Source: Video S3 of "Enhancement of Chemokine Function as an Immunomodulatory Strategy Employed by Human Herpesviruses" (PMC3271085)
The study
The authors ask whether glycoprotein G (gG) of herpes simplex virus types 1 and 2 interacts with chemokines, the secreted proteins that direct leukocyte migration, and whether it affects what chemokines do. They use purified soluble forms of the protein (SgG1 and SgG2) in binding, signalling and cell migration tests.

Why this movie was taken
It belongs to a set of three in which human monocytes are filmed while a micropipette dispenses the chemokine CXCL12β alone, CXCL12β mixed with SgG2, or SgG2 alone. This is the SgG2-alone condition (5 µM, no chemokine added), released at constant backpressure. Monocytes freshly isolated from healthy donors' blood sit on glass coated with poly-D-lysine and VCAM-1. Single panel, transmitted-light DIC, 63× magnification, no fluorescent marker. One frame every 10 s; the printed clock runs from 0 to 3590 s (about 1 h). No scale bar is visible in the frames supplied.

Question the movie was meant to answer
How do human monocytes behave when SgG2 is dispensed without chemokine?

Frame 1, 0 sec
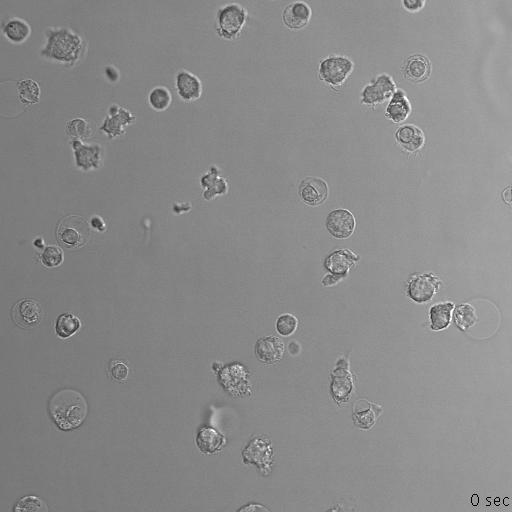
These are human blood monocytes, held to the glass by poly-D-lysine, which binds their negatively charged surface, and by VCAM-1, the endothelial ligand for their integrin VLA-4 (α4β1). In other work, CXCL12 binds the receptor CXCR4 and signals through Gi. This strengthens integrin adhesion and polarises the cell: Rac-driven actin pushes out a leading edge while RhoA and myosin contract the rear. Here the pipette releases only SgG2, so the movie asks whether the viral protein itself triggers spreading, polarity or directed crawling, or leaves the cells at their baseline.

At the start the population is mixed and shows no shared orientation. Several cells have ruffled or spiky margins, and a few are lobed or elongated, so their cortical actin is probably already active from adhesion and handling. Others remain round and smooth, weakly spread at most. A third group carries a large, clear, thin-walled balloon of membrane beside or around condensed, granular contents, which suggests detachment of the membrane from its cortex in damaged or dying cells; these are poor reporters of migration. The small dark bodies may be platelets, red cells or fragments. I cannot identify the pipette tip with confidence, so the source direction is uncertain, and one frame cannot show which cells are moving.

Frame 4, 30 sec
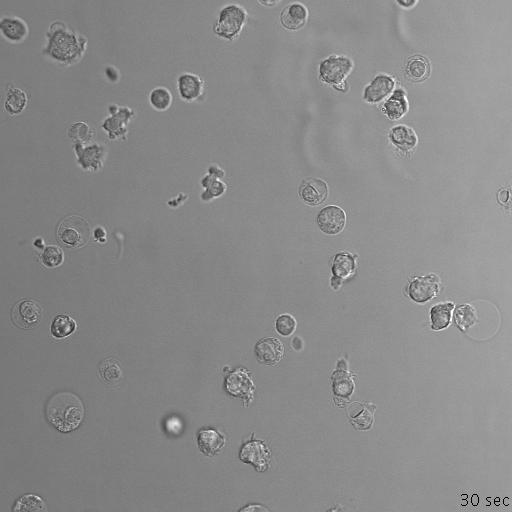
The adherent monocytes are remodelling their edges within seconds but not travelling. One ruffled cell pulls in its granular margin, rounds up and keeps a trailing, spiky protrusion. A lobed cell touching a neighbour smooths into an oval, while another draws in a ruffle and its side appendage becomes more compact. Local actin assembly and myosin contraction probably drive these changes. They point in different directions, so there is no sign yet of a shared polarity toward a source.

Several round or ballooned cells, by contrast, shift the same way with little shape change, as do out-of-focus objects floating above the glass, which move farther. This fits weakly attached cells being carried by flow or convection rather than chemotaxis. One damaged cell at the field margin slides with its large balloon still beside it; a faint rim remains traceable to 30 s as the balloon passes out of view, so there is no sign that the membrane ruptured. Thirty seconds without a no-protein comparison cannot attribute any of this to SgG2.

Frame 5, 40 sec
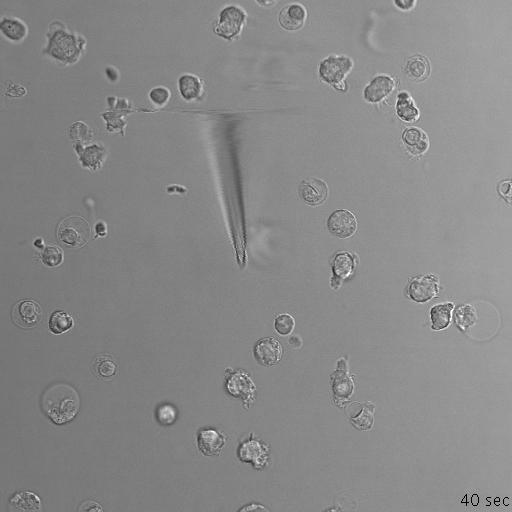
The monocytes now acquire a local source: the micropipette enters the field, its tip focused near the cells, so exposure to SgG2 probably begins about now. Earlier frames are better read as a pre-delivery baseline, and their drift cannot be assigned to outflow from a tip in place, although the pipette approaching above could have stirred the fluid.

Weakly attached cells respond mechanically. To the tip's right, a smooth round cell shifts away without polarising, a dark lobed cell separates from its oval neighbour, and the cell below them moves the same way and turns. Displaced fluid or outflow probably pushes them, since crawling this far in 10 s is unlikely. A lobed cell in the pipette's path is gone from the glass, and an unfocused body now floats beside the tip, so the incoming pipette probably knocked that cell loose. Many ruffled cells hold their places, consistent with firmer adhesion, and none turns toward the tip. The clipped lobed cell at the horizontal seam is probably distorted by movement during line scanning, not contracting.

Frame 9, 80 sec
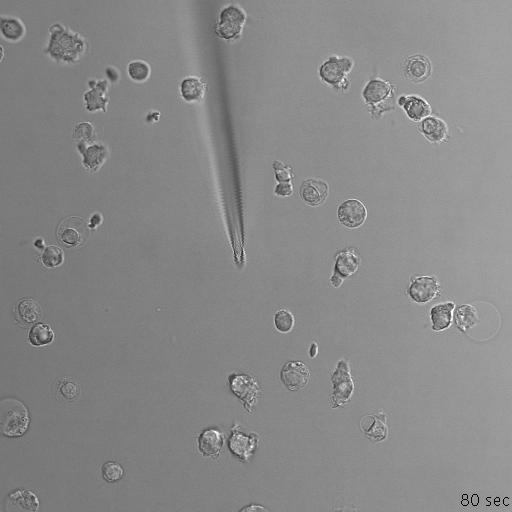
The pipette is now releasing fluid, and the first response is mechanical: weakly attached cells move steadily outward on all sides of the tip. The smooth round cell beside it, a granular cell below and the large ballooned cell farther away diverge from the same point without polarising, as a radial outflow would produce. The star-shaped cell crossed by the earlier scan seam reappears intact and also displaced outward, supporting distortion there. The unfocused body beside the tip moves away and settles as a small lobed cell to the tip's right; it is probably the one dislodged at 40 s, so it got there through suspension, not by crawling.

Firmly attached monocytes keep remodelling. One oval cell extends a spiky, ragged veil, probably built by actin. Another, below the tip, shifts slightly toward its neighbour and the tip while putting out a short projection; moving against the outflow suggests active contraction or adhesion. These responses remain isolated, and the small cell nearest the tip stays almost in place, so about 40 s of delivery shows no population-wide attraction to SgG2.

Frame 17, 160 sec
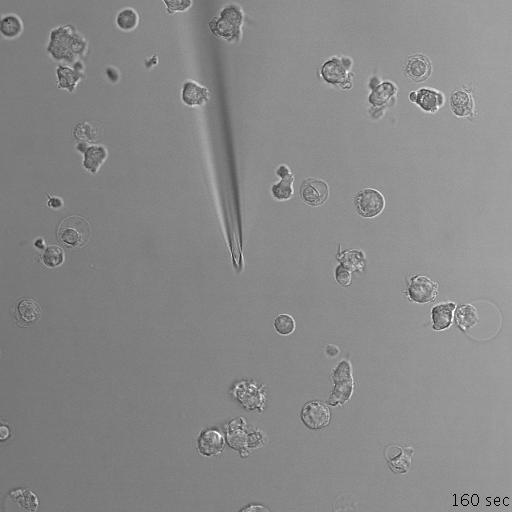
Outward transport continues, and how far a cell moves now appears to depend more on its grip than on its distance from the tip. Three damaged or rounded cells far from the tip, plus a dark one, slide steadily outward to or beyond the field edge, while the small cell nearest the tip only rounds up in place. The smooth round cells keep moving away without forming a front or rear, one monocyte separates from its neighbour outward, and a spiky cell is displaced until it touches a large ruffled one. Another cell settles from suspension, then is carried off. All this fits flow acting on weak VCAM-1/poly-D-lysine attachments rather than repulsion by SgG2.

Anchored monocytes remain active without migrating. Below the tip, one draws in its tail and becomes spiky all round, its neighbour spreads broad ruffles sideways, and an elongated cell smooths its outline, probably through shifting actin assembly and cortical contraction. The neighbour's earlier shift toward the tip has not developed into directed crawling, so two minutes of delivery show no shared polarity.

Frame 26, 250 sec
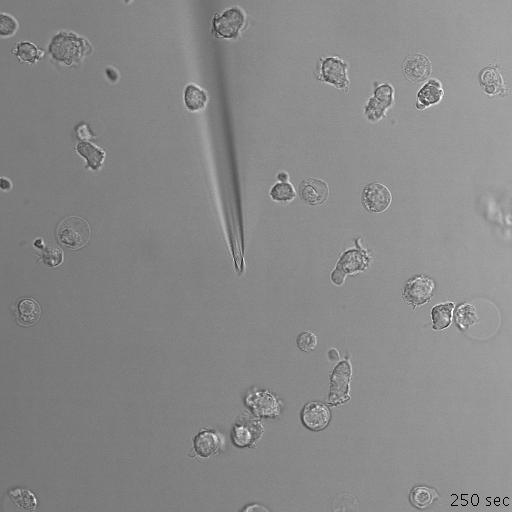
Outflow keeps sorting the cells by adhesion, while attached monocytes near SgG2 change shape without taking up a common heading. The spiky cell that had come to rest against a large ruffled one loses that contact and slides toward the field edge, while the ruffled cell barely moves. Its hold on the neighbour was evidently weak. The small round cell below the tip, a damaged cell farther out and an unfocused clump above the glass also move outward.

Among anchored cells, one beside the tip, with a small rounded body on its near side, lengthens and grows a narrow projection that does not point to the source. Below the tip, the broad ruffles noted earlier were short-lived: that monocyte, the one that had edged toward the tip, pulls in and rounds with little further movement, while its spiky neighbour continues a slow outward shift until the two touch. Local actin protrusion and myosin contraction probably account for the shape changes, and the outward shift may be flow or crawling. Nearly 3.5 minutes of delivery still gives no evidence of chemoattraction, although flow could mask weak crawling.

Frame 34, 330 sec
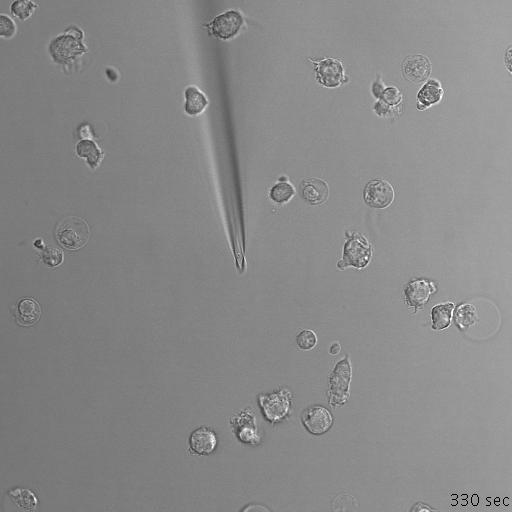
Firmly attached monocytes stay contractile and ruffled under SgG2, but their remodelling still does not organise into a shared, tip-directed front. To the tip's right, the lengthened cell rounds up as its smooth near-side lobe narrows to a stalked ball, then shrinks to a knob. This gradual shrinkage makes a lobe of that cell likelier than a separate body; actomyosin probably draws in a bleb or rear. Its body shifts slightly outward, with ruffles on the far side, so weak polarity and flow cannot be separated.

Below the tip, the touching pair separates: one cell shifts sideways and becomes angular, while its neighbour stays and narrows into a ruffled form. An elongated cell also loses contact with its round neighbour, which slips outward. The spiky cell and others near the edge still travel outward, whereas the small round cell below the tip hardly moves, again pointing to adhesion-dependent transport.

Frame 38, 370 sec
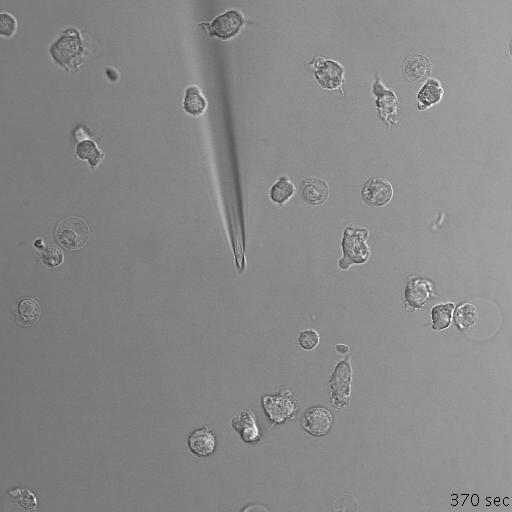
Several anchored monocytes now polarise individually, but along different axes, which argues against a shared cue from the tip. In the upper right, a lobed group resolves into what looks like one elongated cell, with a narrow tail and a ruffled opposite end that does not point directly at the pipette. To the tip's right, the monocyte with the knob builds a broad, two-cornered ruffle and edges that way, roughly crosswise to the source. Its knob persists and lengthens rather than being absorbed, so a contractile rear (uropod-like) now seems likelier than a bleb. Below the tip, one cell withdraws its veil and compacts while its neighbour stays ruffled and shifts slightly away.

Most remaining ballooned and round cells hardly move, though a few at the margins leave the field. Flow has probably already removed the loosest cells, or has weakened. The small body beside the elongated cell blurs, then appears flattened, like a tumbling disc, possibly a platelet.

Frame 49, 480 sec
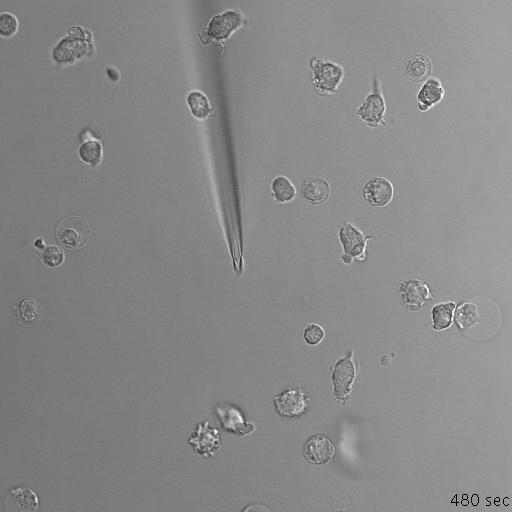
Attached monocytes keep remodelling separately, with no shared advance toward SgG2. To the tip's right, the knobbed cell loses its broad two-cornered ruffle, throws ruffles and a spike to the side away from the tip, and barely travels, so its polarity was short-lived. The elongated upper-right cell shortens its body while drawing out a long, thin tail; the body swings slightly tipward, probably as attachments shift around that anchor, but this is one cell.

Below the tip, a previously smooth round cell becomes covered in rounded knobs by about 440 s. These look like blebs, where contractile pressure probably separates membrane from cortex; stress or early death is possible. Its neighbour rises out of focus on a small attached foot, suggesting partial detachment or a raised veil.

A round cell slides steadily outward, and the small disc tumbles away from the elongated cell. Outflow therefore persists, making loss of loose cells likelier than weakened flow to explain the earlier quiet.

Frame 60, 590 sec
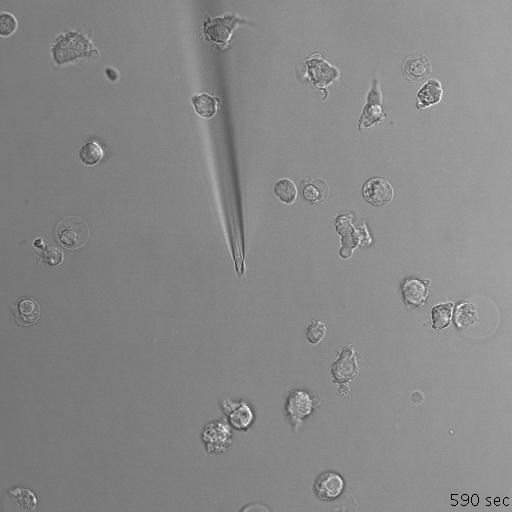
After about nine minutes of SgG2 delivery, anchored monocytes still polarise and reshape one by one without gathering toward the tip. To the tip's right, the knobbed cell constricts into a chain of rounded lobes with a ruffled fan on its far side, probably from strong cortical contraction opposed by local actin assembly. The upper-right tailed cell thickens its tail and sharpens its opposite end, staying anchored. Lower down, an elongated cell widens its upper end, pinches a knobbed tail behind it and creeps slightly against the outflow, but its axis misses the source.

The blebbed cell moves sideways to touch its neighbour, which settles back into focus as a compact, ruffled cell, so that neighbour had stayed attached. Active contraction or cell-cell pulling probably explains this crosswise shift better than outflow. The blebs become finer, so early death is less certain.

Outflow persists: a round cell and a small vesicle travel outward. The round cell slows after about 540 s, perhaps through better grip or weaker flow farther out.

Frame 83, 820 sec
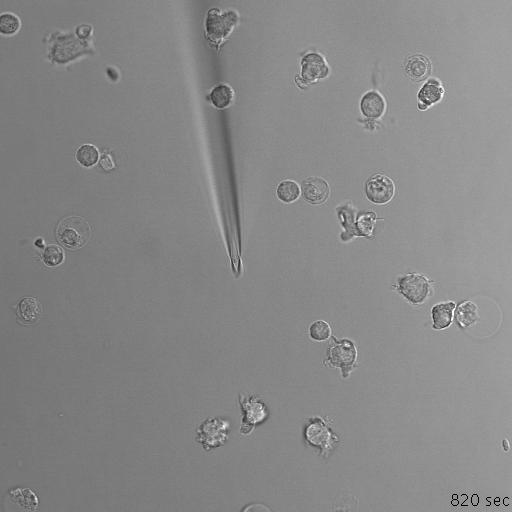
Monocytes under SgG2 still polarise one at a time, and several now lose that polarity by rounding up. The knob-tailed cell below and to the right of the tip broadens its upper end by about 740 s and advances against the outflow, probably by Rac-driven actin, dragging its tail. By 820 s it has rounded and touches the small cell above it, so its path may partly reflect that contact rather than the viral protein.

Others take different directions. The cell right of the tip fills its far-side fan with granular contents while its near-side lobes thin, suggesting cytoplasm squeezed outward, though two overlapping cells remain possible. The upper-right cell becomes smooth and round between a thinning tail and a small ruffle. Below the tip, the blebbed cell's neighbour pulls free, elongates and then compacts; another monocyte shifts outward.

Two ballooned cells lose their clear inner boundary, but focus shifts at the same time, as a motionless disc elsewhere shows, so this is no evidence that dying cells are swelling. The outward-drifting round cell leaves the field, so its earlier slowing was not lasting attachment.

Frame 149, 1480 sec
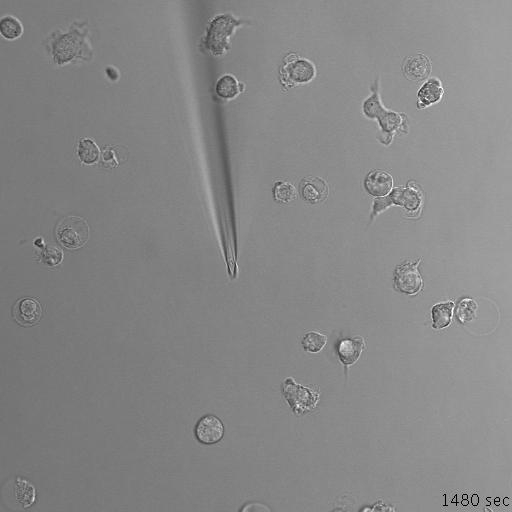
After about 24 minutes of SgG2 delivery, individual monocytes are motile, but their headings still do not converge on the tip. The knobbed cell to its right reaches the round cell above, slips past or beneath it, lifting and shifting it, then emerges on the far side. By 1480 s it has a broad front facing away from the tip and a tapered tail. Actin protrusion and rear contraction probably drive this crawl, although flow may assist it.

The upper-right cell stays tethered by its tail while its body squeezes through a narrow waist into a lobe that also misses the source. Below the tip, one monocyte spreads broadly, compacts and crawls sideways, while a lower one leaves outward. Another beside the pipette shaft becomes conical, then rounds up, so polarity remains transient.

The blebbed cell is smooth and round by about 1060 s and then hardly moves, consistent with recovery or with swelling toward death. The ballooned cells' inner boundaries sharpen and fade repeatedly with a slow focus cycle of about 320 s, so those cells show no real change.

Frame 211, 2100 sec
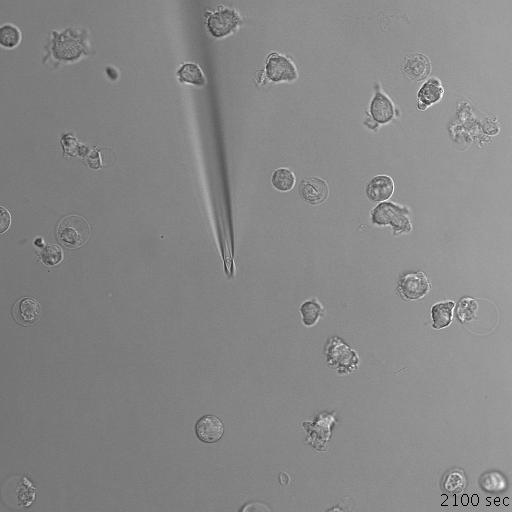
After about 34 minutes of SgG2 delivery, anchored monocytes still crawl and reshape independently. One passes beneath the pipette shaft and becomes wedge-shaped on the other side, with no approach to the tip. The small cell below the tip ends somewhat nearer, but its path runs alongside the source. The cell lowest in that group moves outward until about 1940 s, then stalls while still ruffling.

The formerly knobbed cell pulls in its long tail by 2060 s, leaving a scrap behind, probably because myosin pulled its rear adhesions loose. The upper-right cell's body returns toward its tail anchor. The tailed cell below the tip is covered in knobs by 1770 s and barely travels; these may be blebs or dense ruffles.

A tiny vesicle, a ragged clump and two incoming round cells all drift leftward, some inward, so radial outflow no longer explains all passive transport. Background flow may now dominate there, and could have helped the leftward-moving cells.

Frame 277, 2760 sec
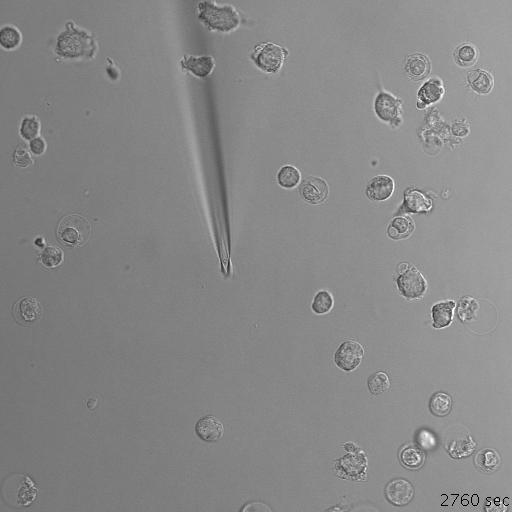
After about 45 minutes of SgG2 delivery, attached monocytes remain contractile and ruffled without gathering at the tip. Below it, the knob-covered cell is largely smooth by 2430 s, then rounds up almost in place. Its knobs were therefore reversible, but, as with the earlier blebbed cell, a smooth, round, motionless end state could mean recovery or decline. The small cell nearest the tip also rounds up and ends slightly farther away, while the lowest ruffled cell resumes moving outward. The upper-right tailed cell pushes out its free end, then shortens it without releasing its anchor, probably through actin protrusion followed by myosin contraction.

Round cells entering from the right do approach the source, but this does not look like attraction. They stay smooth and frontless, and a tumbling disc below the tip drifts the same way. The three-bodied cluster on the far side also ends farther left, away from the tip. Background flow probably dominates, so continued delivery cannot be judged from these movements. One incoming cell passes close against the formerly knobbed monocyte; another stalls, suggesting variable adhesion.

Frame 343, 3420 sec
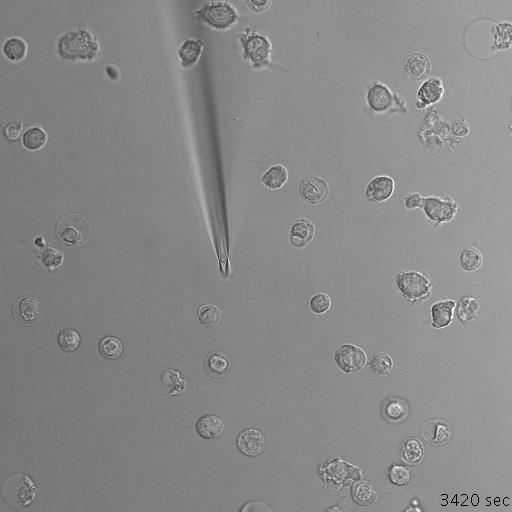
After nearly an hour of SgG2 delivery, anchored monocytes still move independently rather than gather at the tip. The formerly knobbed cell right of the tip draws out lengthwise, then carries its main body farther from the source, against the leftward drift, while a stalked lobe lags behind. Crawling against drift implies real traction, probably actin protrusion with slow rear release. The upper-right cell squeezes its body through a waist and ends round, with a ruffled appendage; the cell by the shaft hooks, then compacts slightly farther from the tip. The small cell below and right of the tip barely moves.

Round and ballooned cells are carried leftward past the tip, and an unfocused body higher up sweeps by much faster, as flow above the glass would produce. One slows below the tip, probably by gripping the coating. Another drifts in with fine filopodia-like spikes and touches an anchored monocyte. The small monocyte that settled between the shaft and a ballooned cell in the first two minutes loosens from its round form and becomes teardrop-shaped toward the shaft, an isolated polarisation that drift could have aided.

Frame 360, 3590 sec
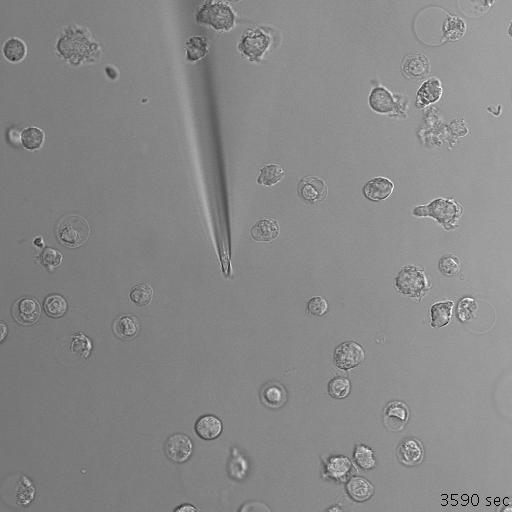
At the end of nearly an hour of SgG2 delivery, the anchored monocytes are still contractile and ruffled but have not gathered at the tip. The formerly knobbed cell moves slightly farther from the source while its stalked lobe thickens into a broad tail, consistent with continued actin protrusion and slow myosin-driven retraction of its rear. The teardrop-shaped monocyte beside the shaft loses its point and becomes angular and ruffled almost in place, so its polarity was transient rather than the start of crawling.

The spiky arrival below and right of the tip swings around its anchored neighbour at a nearly constant distance, with fine strands between them. Adhesive filopodia or membrane tethers probably hold it while the flow turns it. Other round and ballooned cells keep drifting leftward. The one that had slowed below the tip is carried off again, so its grip was brief, and another slides past a stationary cell, again separating transport from grip.

Monocytes here show individual motility without visible shared attraction to SgG2. Without a no-protein control, this movie cannot tell whether SgG2 subtly alters that motility.

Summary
Monocytes grip the VCAM-1/poly-D-lysine coating to differing degrees. In other work, Rac-driven actin pushes the front of such cells while RhoA and myosin contract the rear; neither is labelled here. Before the pipette arrives at 40 s, some cells already ruffle, while others are round, ballooned or probably dying. The incoming pipette probably dislodges one lobed cell, which resettles beside it. From about 50 to 820 s, weakly held cells move outward from the tip without polarising, as outflow would carry them. Anchored cells ruffle, bleb, form tails and round up, each along its own axis. By 1480 s the knobbed cell to the tip's right has crawled past a neighbour and away from the source, while the upper-right cell stays tethered by its tail. From about 2100 s round cells drift leftward, so background flow probably dominates and continued delivery cannot be judged from their movement. At 3590 s anchored cells still ruffle, and none has gathered at the tip.

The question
With SgG2 alone, adherent monocytes show transient, individual polarity and limited crawling, without visible attraction to the tip. The movie answers this partly. The lack of gathering is clear: at 160, 480, 1480 and 3590 s, no cluster forms at the tip and headings do not converge. The large ruffled upper-left cell stays nearly in place, and the knobbed cell roughly doubles its distance from the source. Round cells near the tip late on were mostly carried in by flow. In the companion movie with CXCL12β alone, by contrast, monocytes point fronts at the tip and three crowd onto it by about 23 min; with the CXCL12β-SgG2 mixture, cells reach the tip within about 1.5 min. Those fields began with cells nearer the tip, so the comparison is not matched. Whether SgG2 subtly changes adhesion, speed or polarity remains open: there is no buffer control, the protein is invisible, and flow could mask weak responses.

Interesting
1. One monocyte became covered in rounded knobs at about 440 s, then was smooth and round by about 1060 s and hardly moved to 3590 s. A second, below the tip, was knobbed by 1770 s, largely smooth by 2430 s and then round. A knobbed cell also appears with CXCL12β alone, so this need not be an effect of SgG2. It could be reversible blebbing or swelling towards death. Confidence: high for the shape change, low for the cause. Test with membrane and actin markers plus a viability dye.

2. The upper-right cell repeatedly extended and retracted around a persistent tail anchor, while the knobbed cell eventually freed its long tail by 2060 s. Rear detachment may limit migration on VCAM-1. Confidence: moderate. Test by imaging VLA-4 and myosin, blocking VLA-4 or varying VCAM-1 density.

3. A spiky arrival late in the movie swung around an anchored monocyte with fine strands between them. Adhesive filopodia or membrane tethers could let monocytes capture one another under flow. Confidence: moderate for physical linkage, low for its nature. Test with membrane and actin labels, controlled flow and adhesion-blocking antibodies, with and without SgG2.

